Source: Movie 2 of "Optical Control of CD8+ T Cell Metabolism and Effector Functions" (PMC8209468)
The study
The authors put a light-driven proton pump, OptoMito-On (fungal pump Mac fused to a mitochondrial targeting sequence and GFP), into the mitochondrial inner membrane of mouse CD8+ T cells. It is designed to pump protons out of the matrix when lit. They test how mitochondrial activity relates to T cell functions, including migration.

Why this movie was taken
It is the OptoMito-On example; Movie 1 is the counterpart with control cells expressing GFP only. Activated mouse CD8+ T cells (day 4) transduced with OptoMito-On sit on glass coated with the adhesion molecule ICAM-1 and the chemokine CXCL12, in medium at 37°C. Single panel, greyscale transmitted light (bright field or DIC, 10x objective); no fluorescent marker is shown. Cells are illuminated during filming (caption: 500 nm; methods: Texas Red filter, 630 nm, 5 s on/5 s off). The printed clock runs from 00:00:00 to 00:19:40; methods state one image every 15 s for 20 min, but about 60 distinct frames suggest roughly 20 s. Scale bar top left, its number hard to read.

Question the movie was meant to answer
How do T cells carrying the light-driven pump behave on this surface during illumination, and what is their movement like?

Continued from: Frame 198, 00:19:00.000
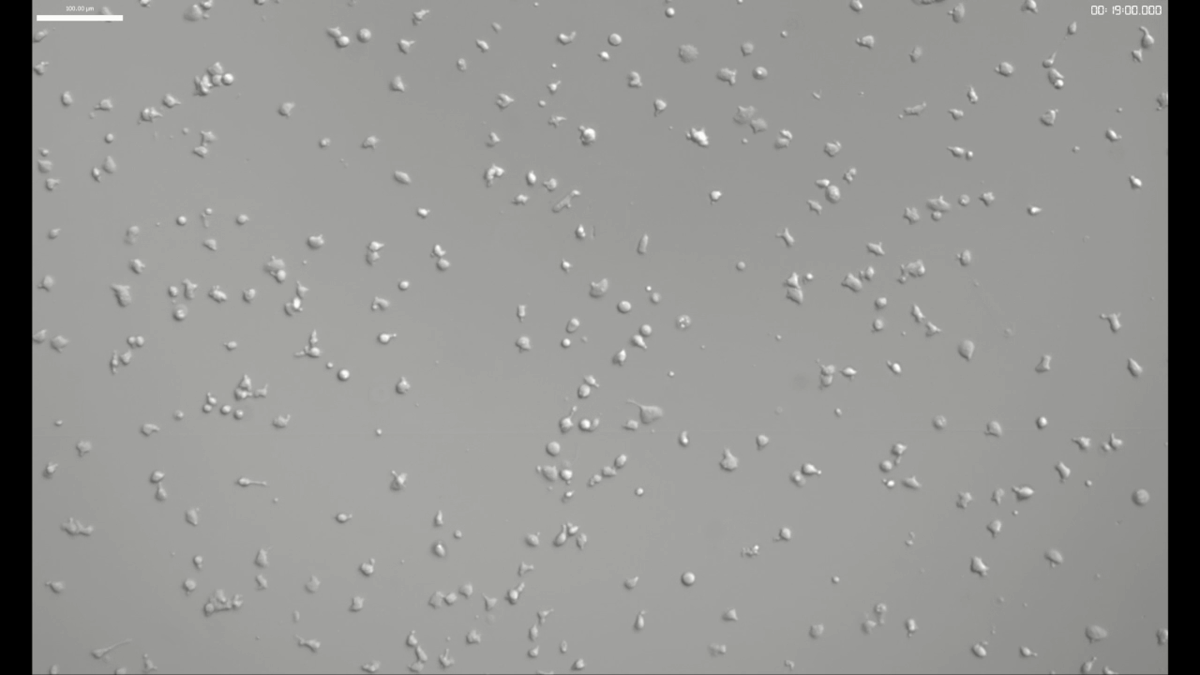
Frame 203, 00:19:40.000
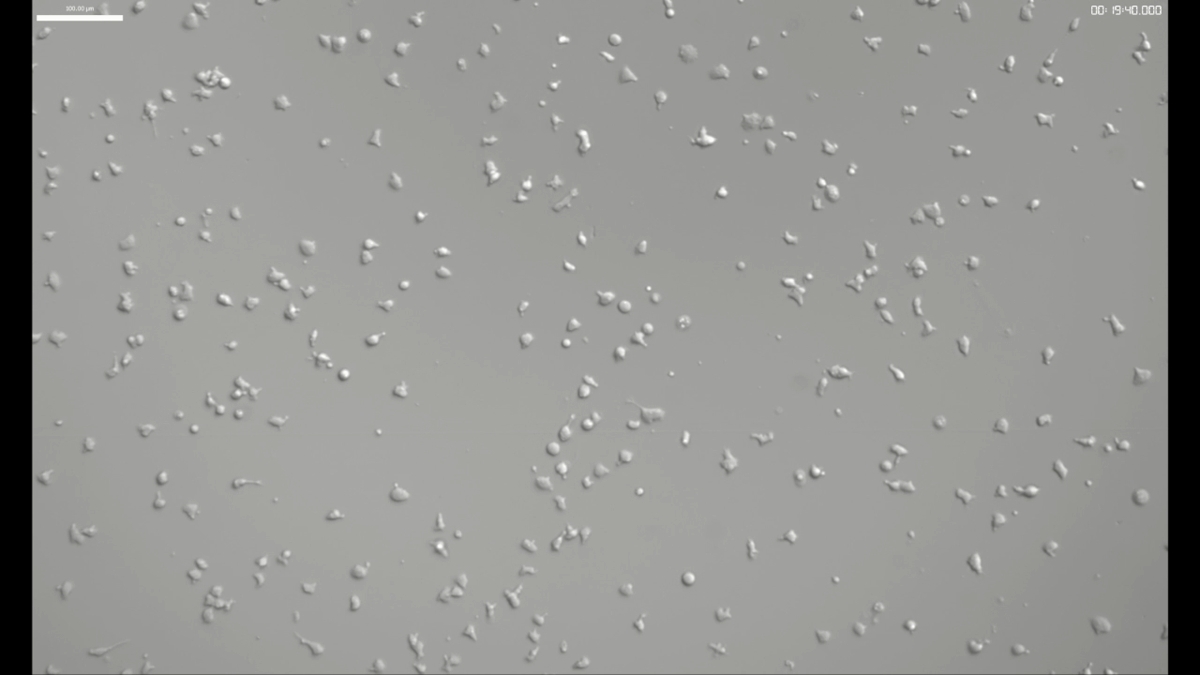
The T cells end filming still crawling, with front, rear and contacts turning over on different schedules. Left of centre, a teardrop-shaped cell advances with its narrow tail behind, about 13 µm in 40 s, so its front and rear are coupled. Nearby, a touching pair separates steadily, while in the upper centre two neighbours come into contact. An elongated cell below them shortens, probably by myosin contraction, without gaining much ground.

Rear release still holds others back: the fan-shaped central cell stays put with its tail extended. The isolated thread and the vesicle-filled cell also remain fixed.

Two blurred, round bodies appear among attached cells for a single frame, then are gone. They are probably floating above the glass, supporting drift as the cause of the fast glides.

Over 20 minutes, illuminated cells sustain undirected, intermittent crawling that rises gradually in typical speed, with no collective stall. That shows motility continues under light, but not by itself that OptoMito-On enhances it.

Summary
Activated CD8+ T cells on ICAM-1 and CXCL12 are expected to grip through LFA-1, push out actin-rich fronts and contract their rears with myosin. From 00:00 they form a mixed population of polarised, spread and round cells, and they crawl without a shared direction to 19:40. Contacts form and dissolve within minutes. Some round cells become polarised (04:40, 17:20), while others stay fixed. Rear release limits some cells: the central tethered cell stays anchored past 06:40, stretches into a stalk by 08:20, draws it in at about 14:00–14:20, then gains a new tail while parting from a neighbour (16:20–17:20). Fast, straight glides by unreshaped round cells (00:00–00:40, 04:40, 13:20) reach about 100 µm/min or more and run roughly the same way, so they are probably drift. A short thread in the upper centre stands alone from 00:00; several cells pass it and none of them made it during filming.

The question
Under illumination, most T cells adhere, polarise and crawl intermittently in assorted directions, while a minority stay round or tethered. Tracked over one-minute steps, with fast drifters excluded, the typical cell moves about 7–8 µm. In the GFP-only movie, at the same scale and timing, the figure is about 3 µm, and cells well separated from neighbours give the same contrast. The typical 160 s displacement is about 18 µm against 6 µm. The pump-carrying cells in this pair of movies are therefore clearly more motile, from the first minutes onward. Typical speed also rises gradually, from about 6 to 9 µm/min here and from about 2.4 to 5 in the control; cells followed for most of the movie change less.

The comparison fits OptoMito-On enhancing migration but does not prove it. It is one field per condition, with different cell densities. Neither movie has a dark period, a GFP channel or a mitochondrial readout, and the stated illumination differs (500 or 630 nm). Because the difference is present at the start, prior light, the culture or pump expression could also contribute.

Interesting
1. Speed rises and round cells become fewer in both movies: here from about 58 to 45, with bright round ones falling from about 30 to 20 in the first 3 min. Since the control shares the rise in speed and the early loss of round cells, continued settling, warming or light itself is more likely than the pump. Confidence is moderate. Compare lit and dark cultures of both kinds after matched settling times.

2. Different cells lie against the same fixed thread, or near it, at 06:40, 11:40, 17:20 and 19:40. It may be adhesive residue that retains passing cells (T cells whose LFA-1 adhesions fail to disassemble shed LFA-1 behind them, PMC2994845), or a surface mark met by chance. I am confident that it predates them, but not that it attracts them. Compare dwell times with random sites, and stain for membrane and LFA-1.

3. The vesicle-filled round cell rolls in and settles at about 00:40, keeps its size to 07:40, then loses over a quarter of its visible area by 09:00 and about 40% by 15:20, while a compact neighbour does not change over that time. It may be dying, perhaps from light stress, or may have changed shape or contrast. Confidence in the change is good, in its cause low, as this is one cell. Test with annexin V, a viability dye and unlit controls.

